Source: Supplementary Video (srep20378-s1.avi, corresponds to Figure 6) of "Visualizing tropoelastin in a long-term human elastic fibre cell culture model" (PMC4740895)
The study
The authors use a lentivirus to make neonatal human dermal fibroblasts stably express human tropoelastin, the soluble monomer of elastin, tagged with the fluorescent protein Citrine under a constitutive CMV promoter, to study elastic fibre formation in culture.

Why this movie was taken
It is the long-term live imaging of the transduced cells. They were grown with 10 ng/mL TGF-β1 for 7 days before imaging, then kept with TGF-β1 at 37 °C and 5% CO2 on a confocal microscope (20x dry objective) for about 7 more days. Green is Citrine-tropoelastin; grey is transmitted light, showing the cells. Single panel; frames appear to be maximum projections of z-stacks (20 × 0.5 µm), as in Figure 6, taken about every hour. Medium was changed on day 4 of imaging. The printed clock runs from 0 to about 6 days 21 h. Scale bar 200 µm.

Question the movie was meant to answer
How do the amount and arrangement of the Citrine signal behave over days in living culture, and what do the cells and any labelled structures do?

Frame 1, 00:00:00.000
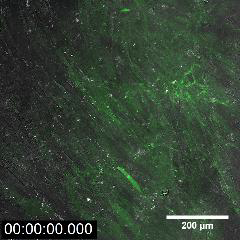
These neonatal dermal fibroblasts are making human tropoelastin-Citrine from a constitutive CMV promoter, so the signal reports where the protein sits, both in the secretory pathway and outside the cell. In elastogenic cells generally, tropoelastin passes through the ER and Golgi, is secreted, coacervates into globules at the cell surface, and is laid onto fibrillin microfibrils with the help of fibulins, where lysyl oxidases cross-link it into durable fibres. TGF-β1 favours matrix production and can stabilise elastin mRNA, though because the CMV promoter drives the transgene, its effect here probably comes largely through the surrounding matrix and assembly machinery. The movie asks whether labelled protein accumulates, and whether moving cells rearrange it.

After seven days in TGF-β1, the fibroblasts already form a dense layer, mostly aligned along one diagonal. Much of the Citrine is dim and hazy, in broad streaks following that alignment, which could be cell-associated, extracellular or out of focus. One spindle-shaped fibroblast, about 110 µm long, is filled with label far above its neighbours, suggesting uneven expression or retention of the protein. Elsewhere a patch of fine, branching strands resembles early extracellular assembly, but a single frame cannot show whether these are cross-linked fibres or thin cell processes.

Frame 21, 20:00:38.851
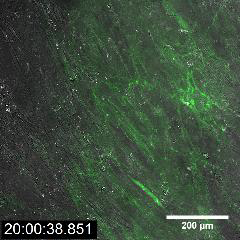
The fibroblasts appear to be gathering tropoelastin-Citrine into an extracellular network while they keep moving. Over 20 h the branching patch persists, brightens and is remodelled: its fine strands draw into a more compact, coarser mesh with bright nodes by about 7 h, then partly reopen. A second, fainter looped strand becomes clear beside it. Such persistence while neighbouring cells shift makes matrix more likely than cell processes, though it does not show cross-linking. Focus may contribute, but the haze does not brighten equally. Probably new protein is being added and cell traction is bundling the strands, as live imaging of elastin in other cultures has suggested.

The bright spindle-shaped fibroblast stays elongated and travels about 70 µm along its long axis, toward the scale-bar end of the layer, pausing between about 3 and 10 h before advancing again. The network patch moves about 25 µm the same way, while streaks elsewhere move the opposite way, so different parts of the layer are flowing past each other rather than the whole field drifting. The cell's label persists. Another labelled cell enters across the upper edge from about 11-13 h and reaches roughly 100 µm inward by 20 h, as a migrating cell would.

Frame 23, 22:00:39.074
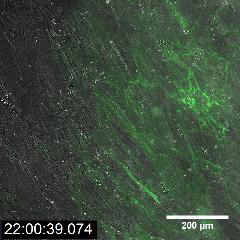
The tropoelastin-Citrine network holds its architecture over these two hours, as expected if it is deposited matrix. At 21 h label all but vanishes on the side of the layer away from the network, is not lost over the network itself, and largely returns by 22 h in the same streaks and strands. That is far too fast and reversible for loss and resynthesis of the protein, and its smooth grading across the field points to a tilt or focus shift. Within the network, the nodes and branches keep their positions, while label strengthens toward its lower end. A short, labelled streak also appears below it by 21 h and persists; it could be a cell process or another strand, or could simply have come into focus.

The bright spindle-shaped fibroblast seems to be switching direction. It now looks longer and thinner, from roughly 130 to nearly 200 µm: the end nearer the scale bar, which led its earlier travel, barely moves, while the former trailing end reaches back along the layer's alignment. It is probably extending a new leading process along its neighbours or aligned matrix, although a tail previously out of focus could contribute. Its dimmer body may reflect spreading or focus, so it is not evidence of secretion.

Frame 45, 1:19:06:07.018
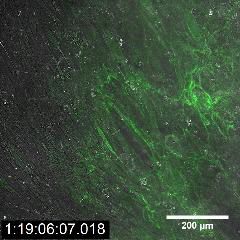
The tropoelastin-Citrine network is being consolidated while the cells migrate around it. Its speckled, open mesh becomes more continuous and cable-like by about 36-39 h, then appears as curved, looping bundles by 43 h, still in the same part of the layer. This fits fibroblast traction drawing deposited strands together, probably while secreted protein adds to them, although focus contributes to their sharpness and cross-linking is not shown. The fainter loop beside it also persists and stands out better.

The bright spindle-shaped fibroblast has reversed its migration: the process it put out at 22 h becomes the front, and the end that led during the first day becomes the rear and draws in about 130 µm between 22 and 29 h. The cell keeps going away from the scale-bar end, its centre covering roughly 200 µm in about 20 h, near 10 µm/h, and it almost stops by about 41 h, shortened from nearly 200 to about 110 µm. A dark, spindle-shaped area beside it shifts only about 15 µm, so this is cell movement rather than drift. Label along that area's border narrows into a thin line, perhaps matrix aligning along a poorly labelled cell, or a cell edge.

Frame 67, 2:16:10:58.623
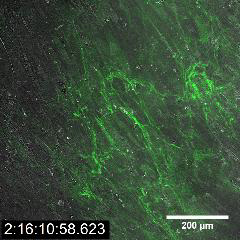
The fibroblast layer now shows tropoelastin-Citrine as a more widespread fibrous network, while deposits already present are reshaped. Beside the bright spindle-shaped cell, a branching strand emerges by about 47 h and becomes a distinct, knotted cable by 54-58 h; a patch below it and the arch around the dark area also gain definition. Fibroblasts are probably adding secreted protein and bundling existing deposits, although sharper focus may contribute.

The original network's loops rearrange into a ring roughly 80-100 µm across, most clearly after 58 h. Cells pulling strands around a less labelled centre could produce this, but no responsible cell can be identified. The line bordering the dark area persists, brightens and bends as that area narrows, so aligned matrix now seems likelier than a cell edge.

The bright fibroblast makes little independent progress; its modest shift resembles that of neighbouring structures. It remains a filled spindle until about 60 h, as bright over its surroundings as at 43 h, then loses about a third of that contrast by 64 h and shows thinner, strand-like label. It may have dimmed, left the focal range or become obscured by matrix, so secretion cannot be inferred.

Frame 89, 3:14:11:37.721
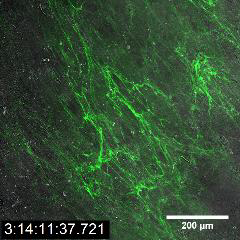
The fibroblasts are now organising tropoelastin-Citrine from separate patches into long, connected cables under apparent tension. The central strand straightens from a curve by about 71 h, then thickens, while the arch around the dark area tightens to a point. The knotted cable beside it draws into a nearly unbroken strand about 160 µm long by 79-82 h, joining a bright node above that leads into newly distinct strands along the layer's alignment. Farther down, a hook-shaped link reaches a separate deposit by 75 h, loops by 82 h and is compact at 86 h.

The original ring persists to about 71 h, then narrows and collapses into a tuft with a trailing strand. Strands can therefore still be rearranged days after deposition, so probably they are not yet locked in place, whatever cross-linking has occurred.

Cell traction plus continuing secretion is the likeliest cause. A focal change near 71 h may have helped the upstream strands appear, but cannot explain straightening or ring collapse. Beside the cable, a broad, faint band lies where the bright fibroblast had been, probably that cell still in place; it could be one of those pulling, but no attachment or pull is resolved.

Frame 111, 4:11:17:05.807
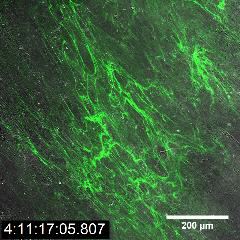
The fibroblasts are thickening the tropoelastin-Citrine network, but tension on it now seems uneven. The left-hand cable, straight at 86-90 h, begins to bow by 93 h and is kinked by 96 h. Its own upper part moves only about 10 µm toward the central strand; the rest of the zigzag comes from a short strand that already lay beside it and now joins it, so that by 107 h the two form one thick bundle around a small gap, with a side branch running continuously into the neighbouring deposit. The cable's ends come closer by only a few µm, so a slight slackening, a sideways pull through the side branch, or both could bend it; either way the earlier straightening was not permanent. The central strand thickens and stays nearly straight.

The tuft left by the original ring reopens somewhat around 96 h, then compacts and extends along the layer. Elsewhere, fine parallel strands multiply, and upstream ones border elongated unlabelled spaces, perhaps cells whose surfaces guide deposition.

Total label rises smoothly by about a third over the interval, which fits continued secretion and assembly. The day-4 medium change falls near this period, but no step in label marks it.

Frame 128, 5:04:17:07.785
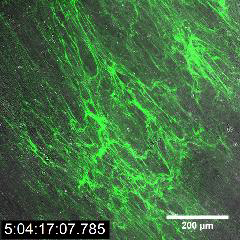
The fibroblasts are now mostly reinforcing the tropoelastin-Citrine framework, although its strands still move locally. The zigzag bundle keeps its shape while its small gap largely fills by about 113 h, leaving a thick, branched cable by 124 h. This fits added protein coating and fusing adjacent strands, with compaction contributing.

Tension is still being redistributed. The cable's side branch becomes a U: its low point hardly moves, but its far end turns up toward the central strand by 118 h, while a thin strand beyond it straightens. The central strand, straight earlier, gains a slight kink lower down. Cells probably pull these links in different directions, though the new upturn could also be freshly added matrix, and no cell can be identified pulling.

The tuft from the original ring broadens, merges with the smaller deposit beside it and shifts roughly 20 µm up the layer, trailing straighter, parallel strands. The nearby arch moves only about 10 µm and in another direction, so this is partly local remodelling. Below the cable, fine strands become denser, especially after 118 h. Continued assembly is likely, though the final frame's general brightening may exaggerate it.

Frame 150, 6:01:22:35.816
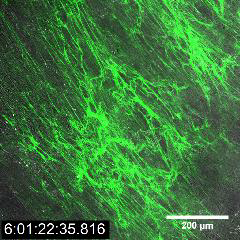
The fibroblasts are now mostly filling in the tropoelastin-Citrine framework, joining its cables through a denser mesh. The thick zigzag cable keeps its position, while fine strands below it merge into a broad band along the layer's alignment, clearest after about 138 h. The lower deposit also connects to this band through a curved strand. Continued secretion and assembly onto existing matrix fits best; the general haze brightens too, but elongated unlabelled spaces, perhaps cells, stay dark, so the added label remains patterned.

Traction probably continues, more gently. The cable's U-shaped side branch shortens and its low point rises roughly 30 µm, against less than 10 µm for the cable itself, with its far end becoming blunter, while the central strand loses its slight kink. Beside the strand's lower continuation, a narrow unlabelled slit becomes better outlined, perhaps a cell wrapped by matrix.

The tuft from the original ring lengthens up the layer into a large, streaming bundle, mainly after about 134 h, joining strands that were separate. Bundling along aligned fibroblasts could produce this, though none is resolved pulling.

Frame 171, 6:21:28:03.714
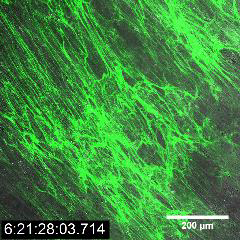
The fibroblasts are still filling in the tropoelastin-Citrine framework along the layer. The zigzag cable loses its distinct kinks, mostly after about 156 h, and merges into an almost continuous band, although the strands' overall alignment changes little. Label in the central network rises steadily by about 15%, so continued secretion and assembly there is likely. On the cable's far side, where label was sparse, many parallel strands appear together within one hour, at 147 h, while the central network hardly brightens. That is too abrupt and one-sided for deposition; most of these strands were probably already there and came into focus.

Local pulling continues. The large streaming bundle becomes denser and its lower strands straighten, while strands at its flank curve around an unlabelled space that opens by about 152-156 h, perhaps a cell pushing in or matrix being drawn aside. Below the former U-shaped branch, a rounded unlabelled space becomes sharply bordered by label. A frayed side branch from the central arch gathers into a hooked cord by 159-161 h, then straightens and points down the layer, as expected if its end is being pulled.

Over the week, label accumulated about fivefold as a persistent network that was repeatedly reshaped. Neither its cross-linking nor the cells doing the pulling can be resolved here.

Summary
Fibroblasts secrete tropoelastin, which in elastogenic cultures generally gathers into globules, settles on a microfibril scaffold and is cross-linked (PMC9027394). Here, tropoelastin-Citrine went from haze and one fine branching patch to a dense network running along the layer over about 6.9 days. During the first day that patch persisted and coarsened while a brightly filled fibroblast crept about 70 µm along the layer; at 22 h it reversed, then travelled roughly 200 µm the other way and stopped by about 41 h. New cables emerged from about 47 h. The original patch formed a ring after 58 h, which collapsed into a tuft by 86 h as separate deposits joined into straight cables. One cable kinked and fused with a neighbouring strand at 93-107 h, so tension was being redistributed. Strands went on thickening and multiplying, then merged into broad bands along the layer by 165 h. Continued secretion onto existing matrix, with cell traction bundling it, explains this best. Secretion, cross-linking and the pulling cells were not seen directly.

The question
The movie answers this partly. Mean Citrine signal, as displayed, rose about fivefold: by only a quarter in the first 43 h, then faster, to roughly twice the starting level at 86 h and more than three times at 124 h, with no step at the day-4 medium change. It changed from haze and isolated patches (0 and 22 h) to connected cables (86 h), a thickened mesh (124 h) and dense bands (165 h). Labelled structures persisted for days while bending, straightening, collapsing and merging, so the network was remodelled as it grew. One labelled fibroblast clearly migrated and reversed direction; most cells are poorly resolved. The amounts are approximate: the one-hour fade at 21 h and a one-hour gain on the sparsely labelled side at 147 h show that focus alters brightness, and the brightest strands saturate the display late on. The frames cannot establish whether the strands are mature, cross-linked elastic fibres.

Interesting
Strands were rearranged days after they appeared: the ring collapsed by 86 h and a straight cable kinked by 96 h. Loose cross-linking or a flexible scaffold could allow this. The rearrangement is clear, its cause uncertain. Inhibiting lysyl oxidase with BAPN, or myosin with blebbistatin, while tracking strands would test it.

Label was concentrated around established deposits, while the sparsely labelled side showed strands only later, and many of them at once at 147 h. Existing matrix may seed growth, or high-expressing cells may sit or migrate there, but much of the sparse side may simply have been out of focus, so I have low confidence in the pattern. Deeper z-stacks with autofocus, pulse-chase with a second tropoelastin colour, and fibrillin-1 staining with a cell marker would separate these.

The bright fibroblast stayed filled with label for about 60 h, through a reversal of migration, and then faded into its surroundings beside a growing cable. It may have secreted its store, been hidden by matrix or left the focal range. A co-expressed cytoplasmic reporter would tell these apart.

Elongated spaces stayed unlabelled as surrounding matrix brightened. They may be low-expressing cells, cells that secrete quickly, or gaps; I am unsure. Membrane and nuclear dyes would distinguish them.

